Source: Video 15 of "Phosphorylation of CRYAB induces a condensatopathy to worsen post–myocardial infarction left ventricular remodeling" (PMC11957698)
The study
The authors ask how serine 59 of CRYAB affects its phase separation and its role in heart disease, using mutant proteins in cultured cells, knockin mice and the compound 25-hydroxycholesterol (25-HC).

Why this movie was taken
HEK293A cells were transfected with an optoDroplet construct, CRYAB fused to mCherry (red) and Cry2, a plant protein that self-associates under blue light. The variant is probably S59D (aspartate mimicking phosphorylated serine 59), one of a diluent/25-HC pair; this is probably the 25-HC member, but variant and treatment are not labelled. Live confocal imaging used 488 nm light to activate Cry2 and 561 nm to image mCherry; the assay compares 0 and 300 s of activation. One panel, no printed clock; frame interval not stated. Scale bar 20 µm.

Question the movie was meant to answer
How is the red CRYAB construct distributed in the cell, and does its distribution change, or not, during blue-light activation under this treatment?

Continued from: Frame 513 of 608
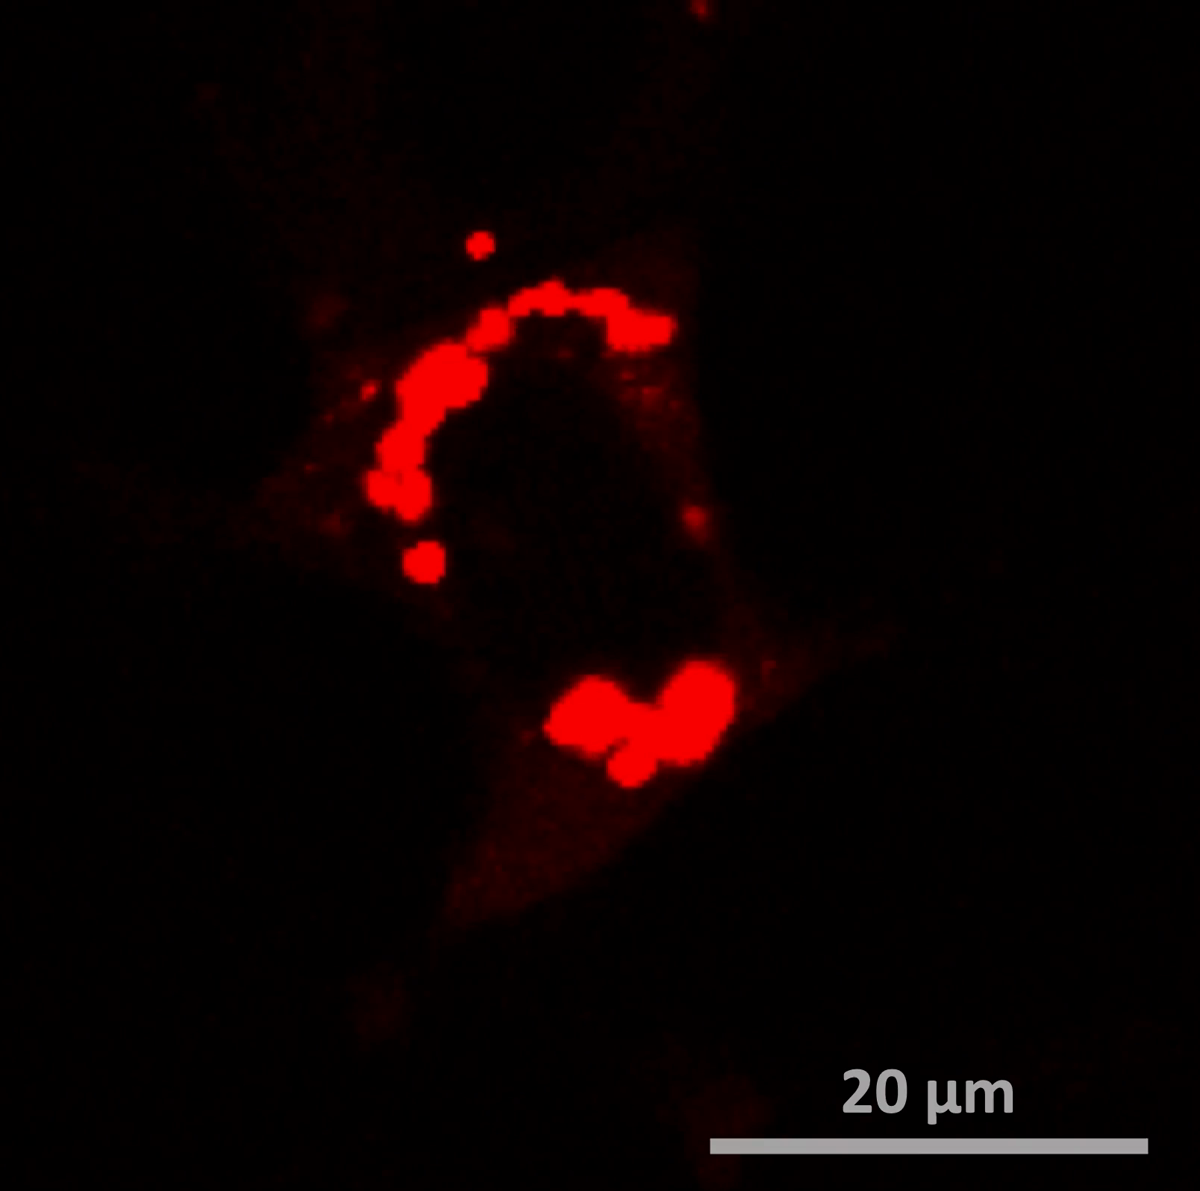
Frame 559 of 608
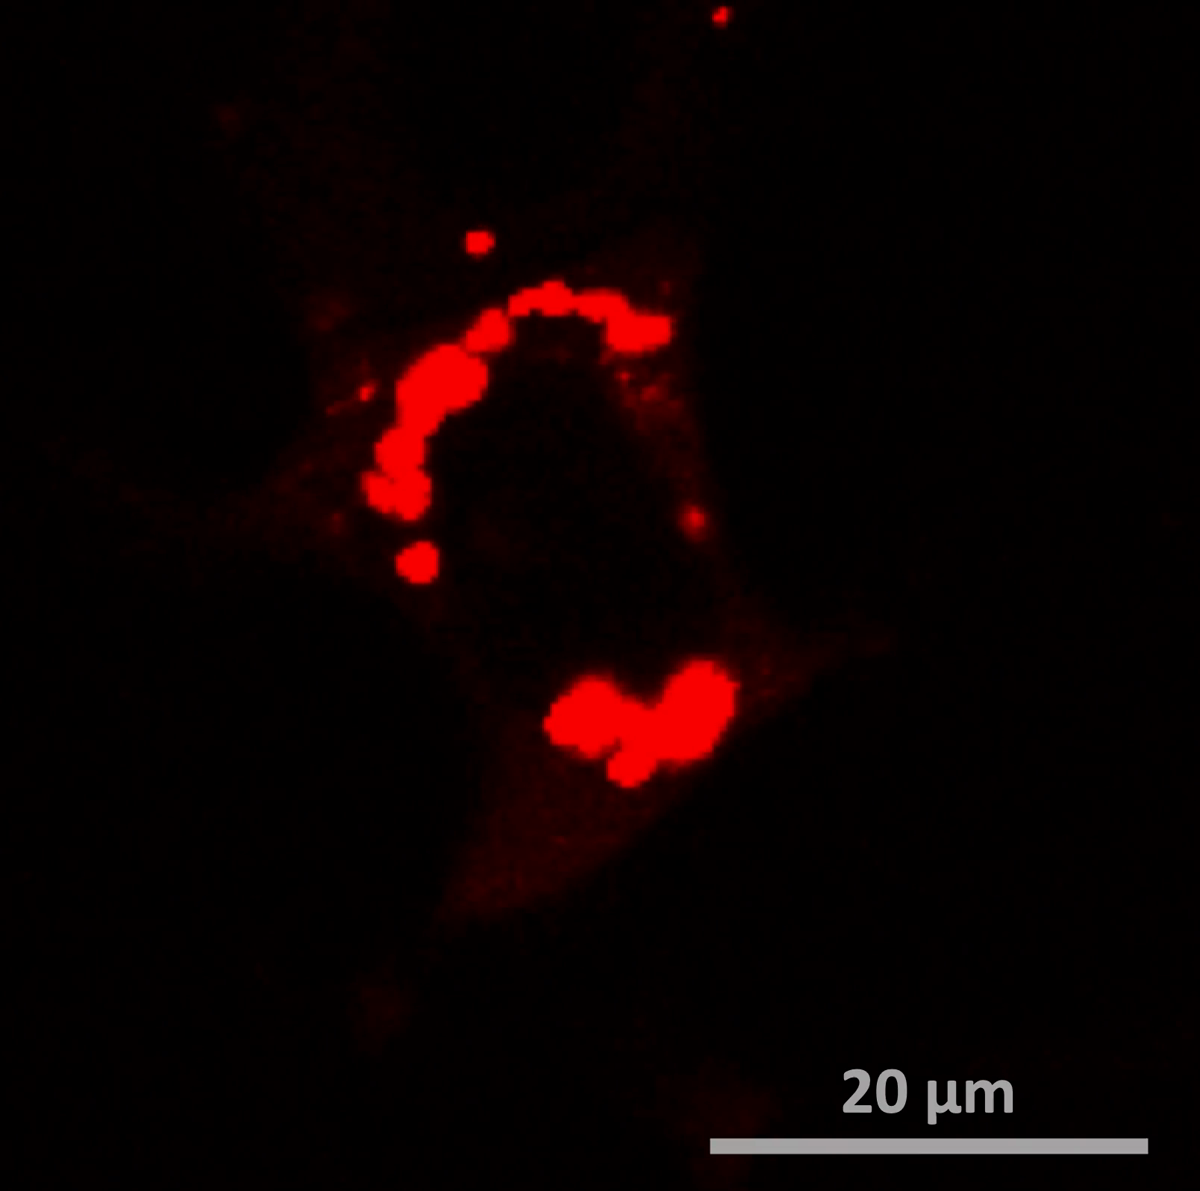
The large CRYAB bodies remain arrested beside the nucleus, and the mobile assemblies are again mainly those of the neighbouring cell. The punctum on its flank comes back fully into view and brightens, ending about 1 µm away, mostly sideways and slightly back toward the main cell, after several short steps. Its return suggests it had only slipped partly past the field edge, and its sideways path weakens the case for outward transport. The dim punctum on the other flank, if it is the same particle, also ends about 1 µm closer to the main cell. Both puncta moving that way could reflect a small shift of the neighbouring cell itself, but the particle near the border barely moves.

A hazy spot at the border beyond the chain's left flank becomes a sharp punctum mid-interval, then fades again. That reversal fits a particle crossing the focal plane better than lasting Cry2-driven condensation. The linking body's narrow neck to the crest thins slightly, the far cluster keeps its cleft, and the cytoplasmic haze persists, so neither fusion nor net recruitment is visible.

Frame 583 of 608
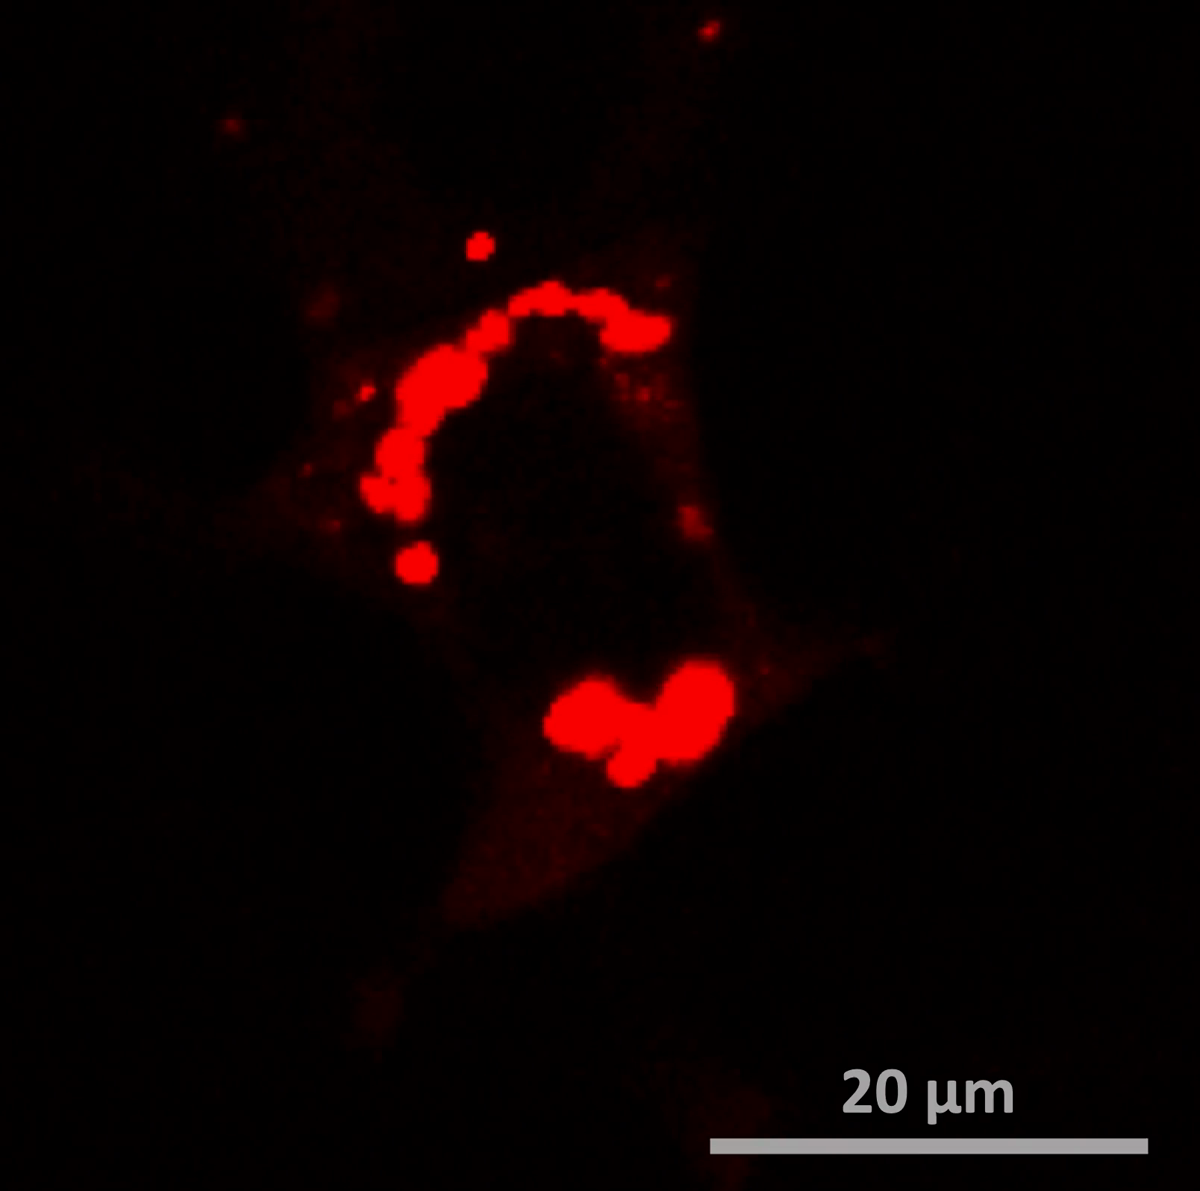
The CRYAB condensates remain arrested as the recording nears its end, and movement is again mainly in the neighbouring cell. The punctum on its flank slips about 1 µm back toward the main cell, mostly early, then partly returns and shifts sideways while flickering in brightness. With its earlier reversals, this makes steady one-way transport along that flank unlikely, though its long outward run before the field edge is still larger than its usual jostling. The particle near the border barely moves and does not grow.

The dim punctum on the neighbour's other flank sharpens at the end, and fine spots become distinct at the main cell's left flank, but the punctum on its opposite flank blurs. Cry2-driven clustering would be expected to sharpen puncta more uniformly, so small assemblies passing through focus remain the likelier explanation, particularly as the cytoplasmic haze beyond the far cluster persists.

The linking body keeps its broad contact with the largest body and a narrow neck to the crest, while the far cluster's smallest lobe stands out more clearly. Contact still does not progress to rounding, consistent with gel-like or very viscous material.

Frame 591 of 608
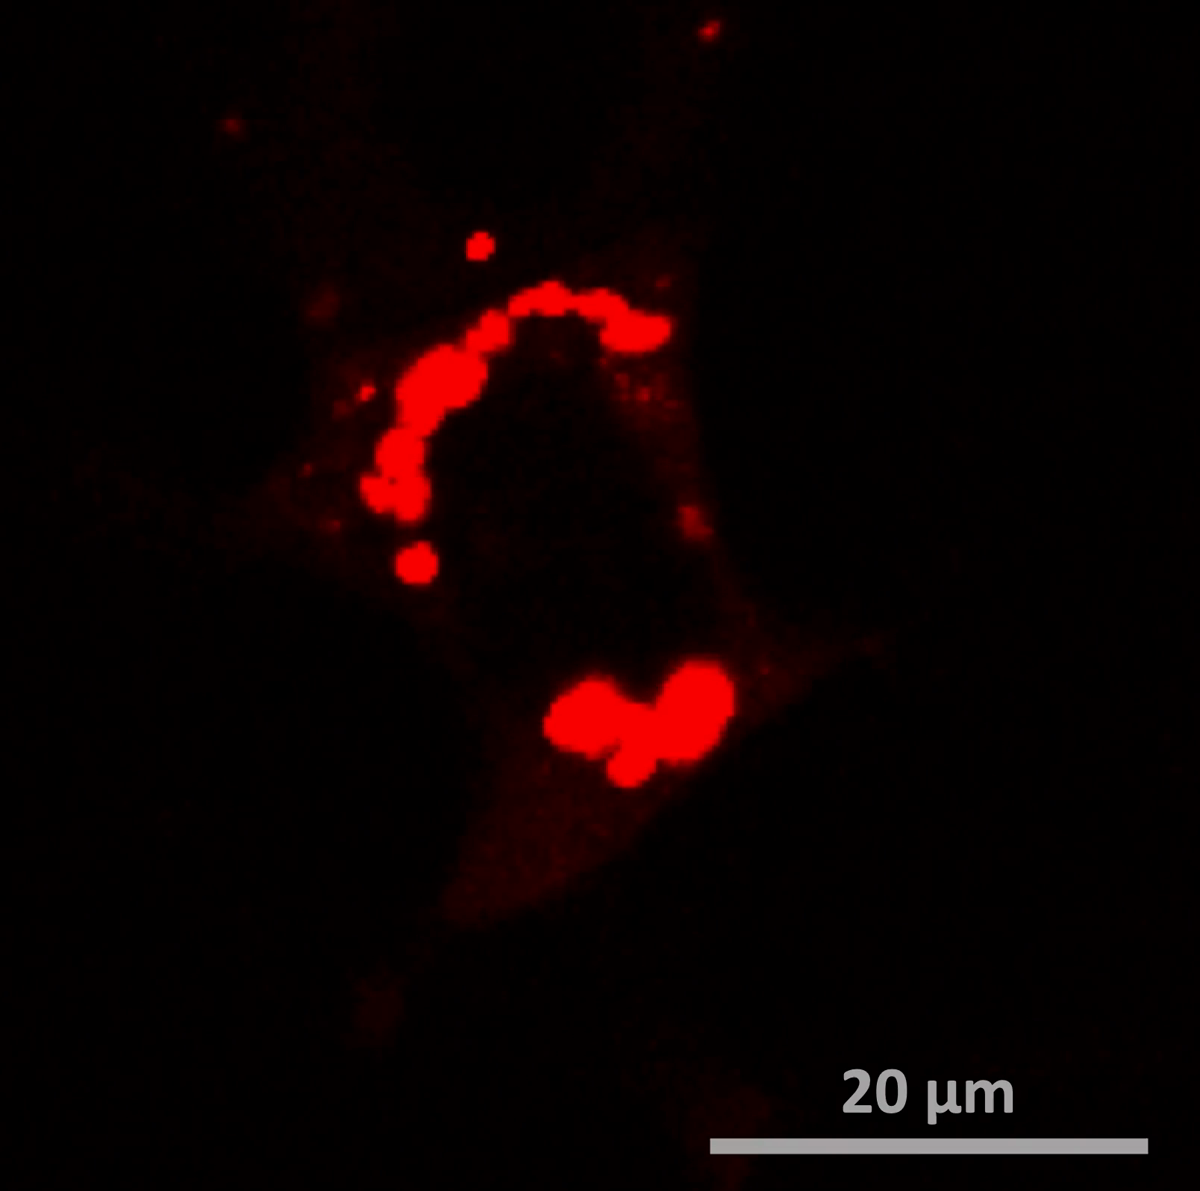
The CRYAB condensates and the thin cytoplasmic pool show no visible change over this short interval. Even the small assemblies that usually wander, including the neighbouring cell's particle and flickering distal punctum and the fine spots beside the main cell's chain, keep the same positions, outlines and brightness. Mobile particles are unlikely to freeze all at once, so this is a repeat of one acquired image, and the interval adds no evidence about whether the large bodies are arrested or whether blue light recruits more protein.

New images arrive only about every eight frames, so pauses and sudden steps need no cytoskeletal pushes: ordinary diffusion sampled at sparse updates would look the same. The wandering and its reversals still stand, since they show up between distinct images.

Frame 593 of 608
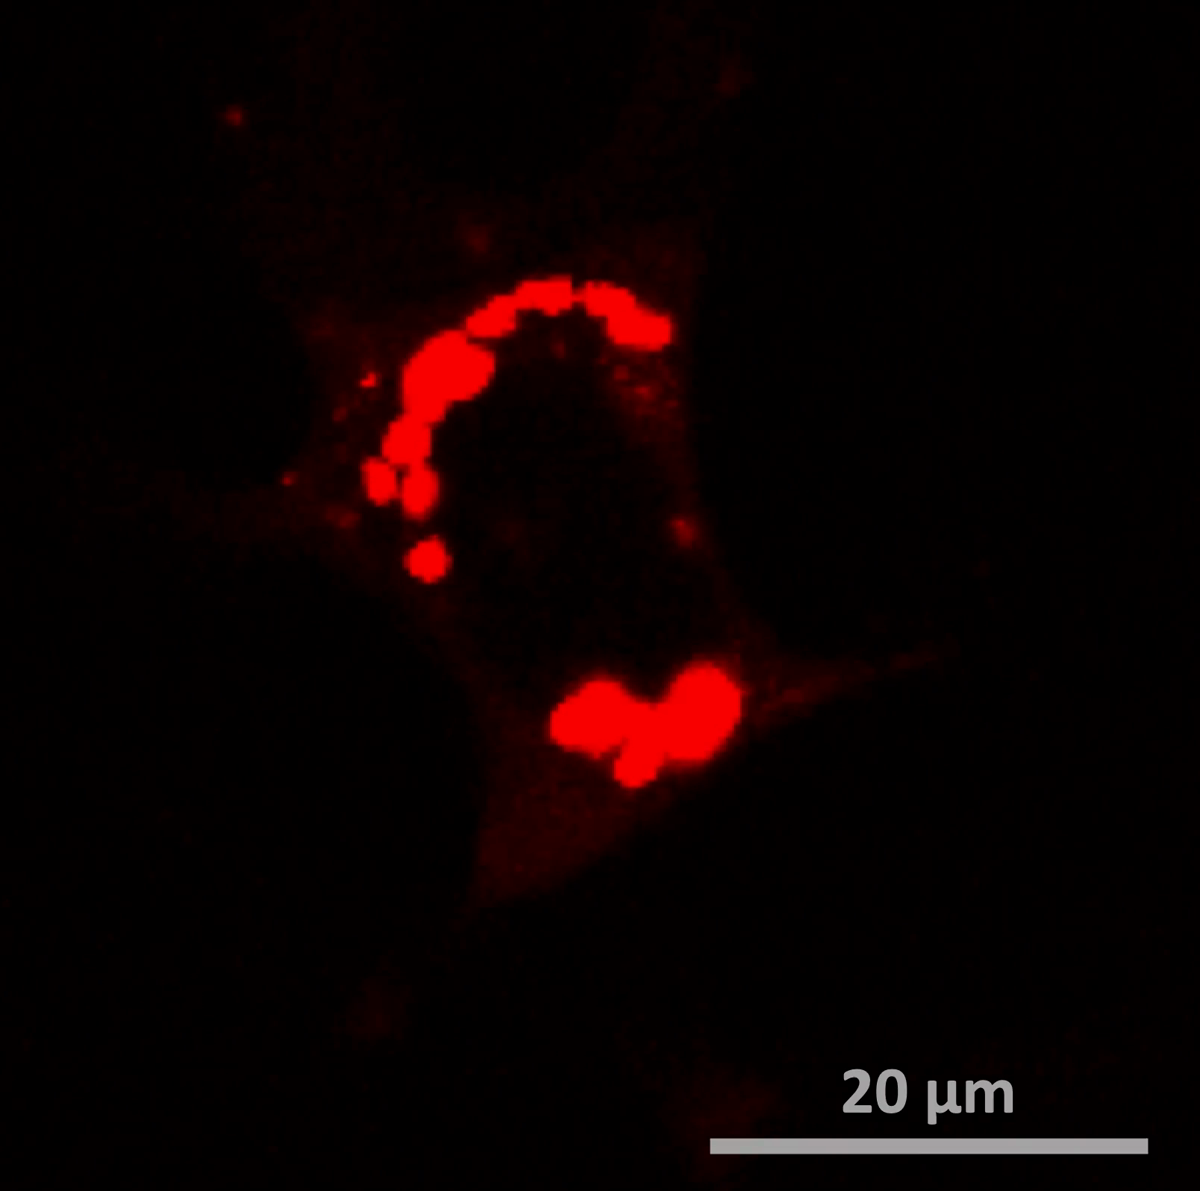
The movie returns to its starting point here, so the sudden change in the CRYAB assemblies is not a response to blue light. The particle in the neighbouring cell falls back to a faint haze, its bright distal punctum is lost, and the two lobes at the chain's lower end separate, all in one update. The cell corner beyond the far cluster also draws in by about 1 µm, and a thin process beside that cluster becomes visible. Every one of these features, down to the fine grain of the cytoplasmic haze, matches the first frame, so this is the first acquired image shown again.

The jump therefore compares the end of the recording directly with its start. The large bodies keep nearly the same number, size and layout, and the haze beyond the far cluster has the same strength at both ends, so soluble CRYAB has not visibly been drained into condensates. What did change over the recording is the shape of the cell's edges, the closing of the slit between the lower lobes, and the brightening of one particle in the neighbour. The separated lobes show where those contacts stood at the start, not a reversal of fusion.

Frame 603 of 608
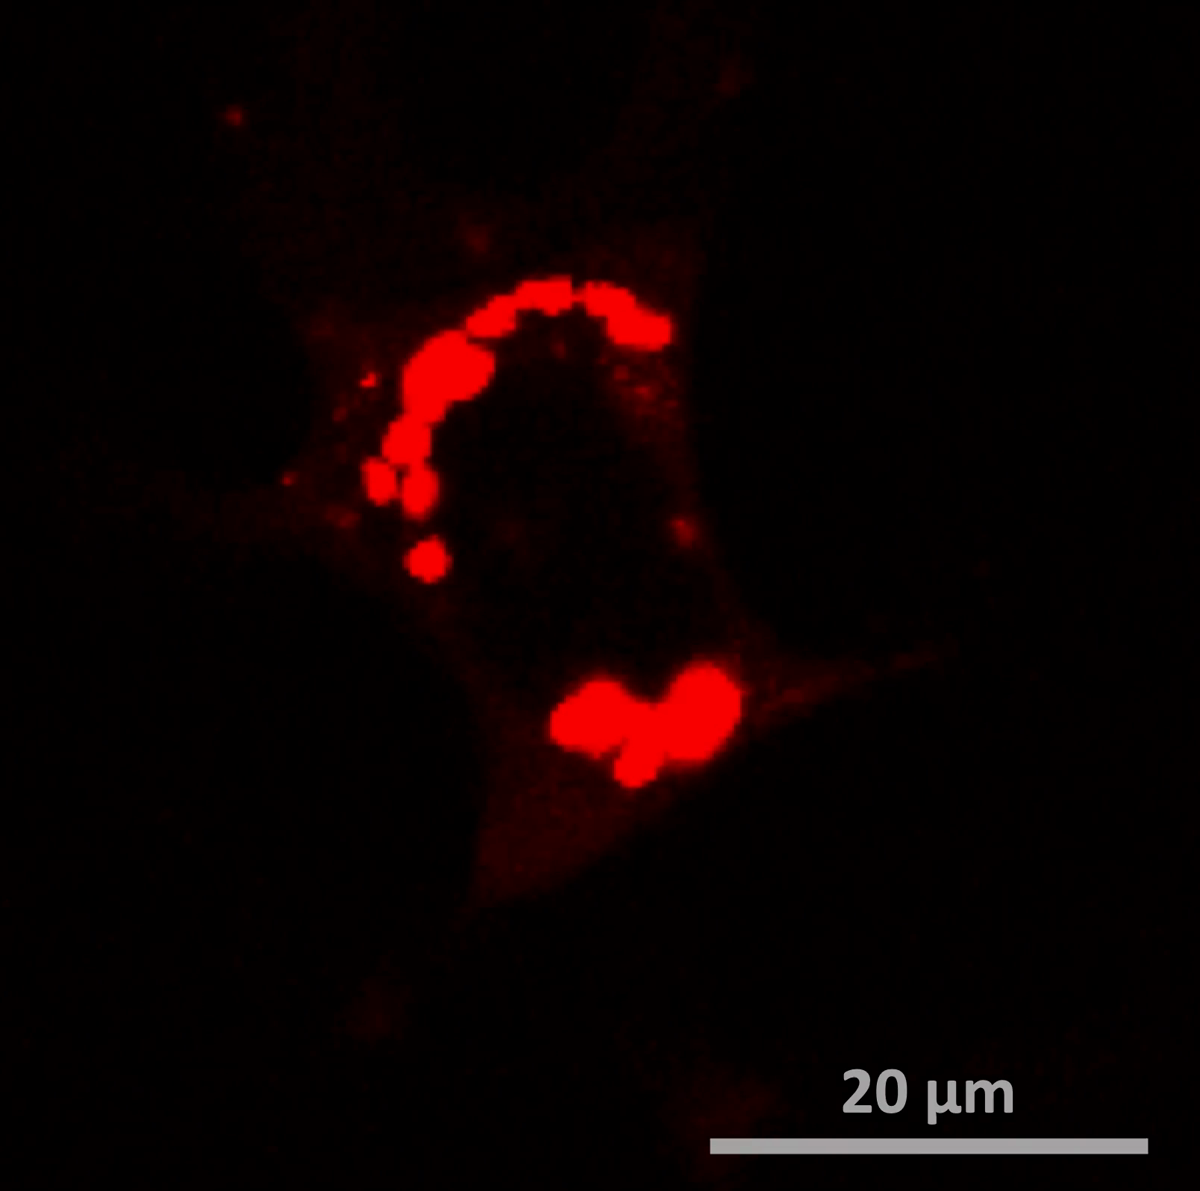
The CRYAB condensates, the small assemblies and the dilute cytoplasmic pool show no visible change in this interval. The faint spot in the neighbouring cell, the puncta beside the chain's left flank and the separated lobes at its lower end all keep the same shape and brightness. This is the recording's first image still being held, so it says nothing new about whether the bodies are arrested or whether Cry2 is recruiting CRYAB.

As a second look at the early state, it confirms that the large bodies kept much the same number and layout through the recording, and that the later bright particle outside the chain's crest was one mobile assembly, already present as a haze at the start.

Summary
CRYAB is a small heat-shock chaperone that forms dynamic oligomers. Fusing it to Cry2 lets blue light add self-association and push it toward condensation. This cell is already heavily condensed at frame 1: large bodies form an arc around one side of the probable nucleus, a lobed cluster lies at its opposite end, and a thin cytoplasmic pool remains. A second, much dimmer cell almost certainly abuts it beyond the arc's crest, with its own nucleus, faint haze and a few small assemblies. Through frame 591 the large bodies keep their size and general layout, though some contacts change. One crest junction opens and closes until about frame 131, then stays joined. The small body linking the crest to the largest body loosens from the crest from about frame 199 and keeps a broader contact with the largest body. The slit between the lobes at the lower end shrinks from about 0.8 to 0.2 µm². In the neighbour, a faint spot becomes a bright 1.3 µm particle by about frame 117, then wanders without growing. At frame 593 the first image is shown again; nothing dissolves. There is no clock. The file holds 73 distinct images, so if they span the 300 s assay, one came about every 4 s.

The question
Largely answered for this cell. CRYAB sits mostly in large perinuclear bodies, with a thin cytoplasmic pool and small puncta, and this distribution changes little: cytoplasmic haze differs by less than about 3% between the first and last images (comparing frame 593 with frame 591), the area of bright bodies is stable, and the number of small puncta does not rise. The same paper's Video 2, probably the FUS-N positive control, starts diffuse and gains dozens of puncta, so light-driven condensation is visible in this assay when it happens. The one gain here, the neighbour's particle, was already a hazy spot at frame 1 and probably entered focus. Saturation hides any accumulation inside the bodies, and condensation before frame 1 leaves no dispersed baseline. Another movie of the set, Video 13, likewise starts with large stable bodies. Activation timing, variant and treatment are unlabelled in this movie, so it cannot show whether 25-HC has any effect.

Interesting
1. The two cells differ sharply. The bright one holds large bodies; the dim neighbour has weak haze and a few small assemblies. Condensation that depends on expression level would explain this, and would mean the bodies formed before any light. Confidence is moderate that these are two cells, low for the cause. Sorting cells by mCherry level and imaging before any 488 nm light would test it.

2. Bodies touch for long periods without rounding into one, contacts can loosen, and only the lower lobes draw steadily together. This suggests gel-like or very viscous CRYAB with adhesive surfaces. The bodies line the nucleus, so they could also be aggresome-like deposits or be held by ER or intermediate filaments; that is a guess. I am moderately confident of slow material, because saturation and focus blur the contacts. Unsaturated z-stacks, FRAP, light-off recovery, and vimentin, γ-tubulin and ubiquitin markers would test it.

3. The neighbour's assemblies move differently from each other. The particle near the border stays within roughly a micrometre and its spread levels off, as for a confined body, and it is almost still after about frame 467. The punctum on one flank instead runs nearly 4 µm away from the main cell between frames 171 and 481, reaching the field edge, then comes part of the way back. Transport, or movement of the neighbour itself, could explain the run. Meanwhile the main cell remodels its edges: the thin process beside the cluster fades or shortens by about 2 µm and the corner beyond the cluster advances by about 1–1.5 µm. Microtubule and membrane markers, with mCherry-Cry2 and no-blue-light controls, would help.

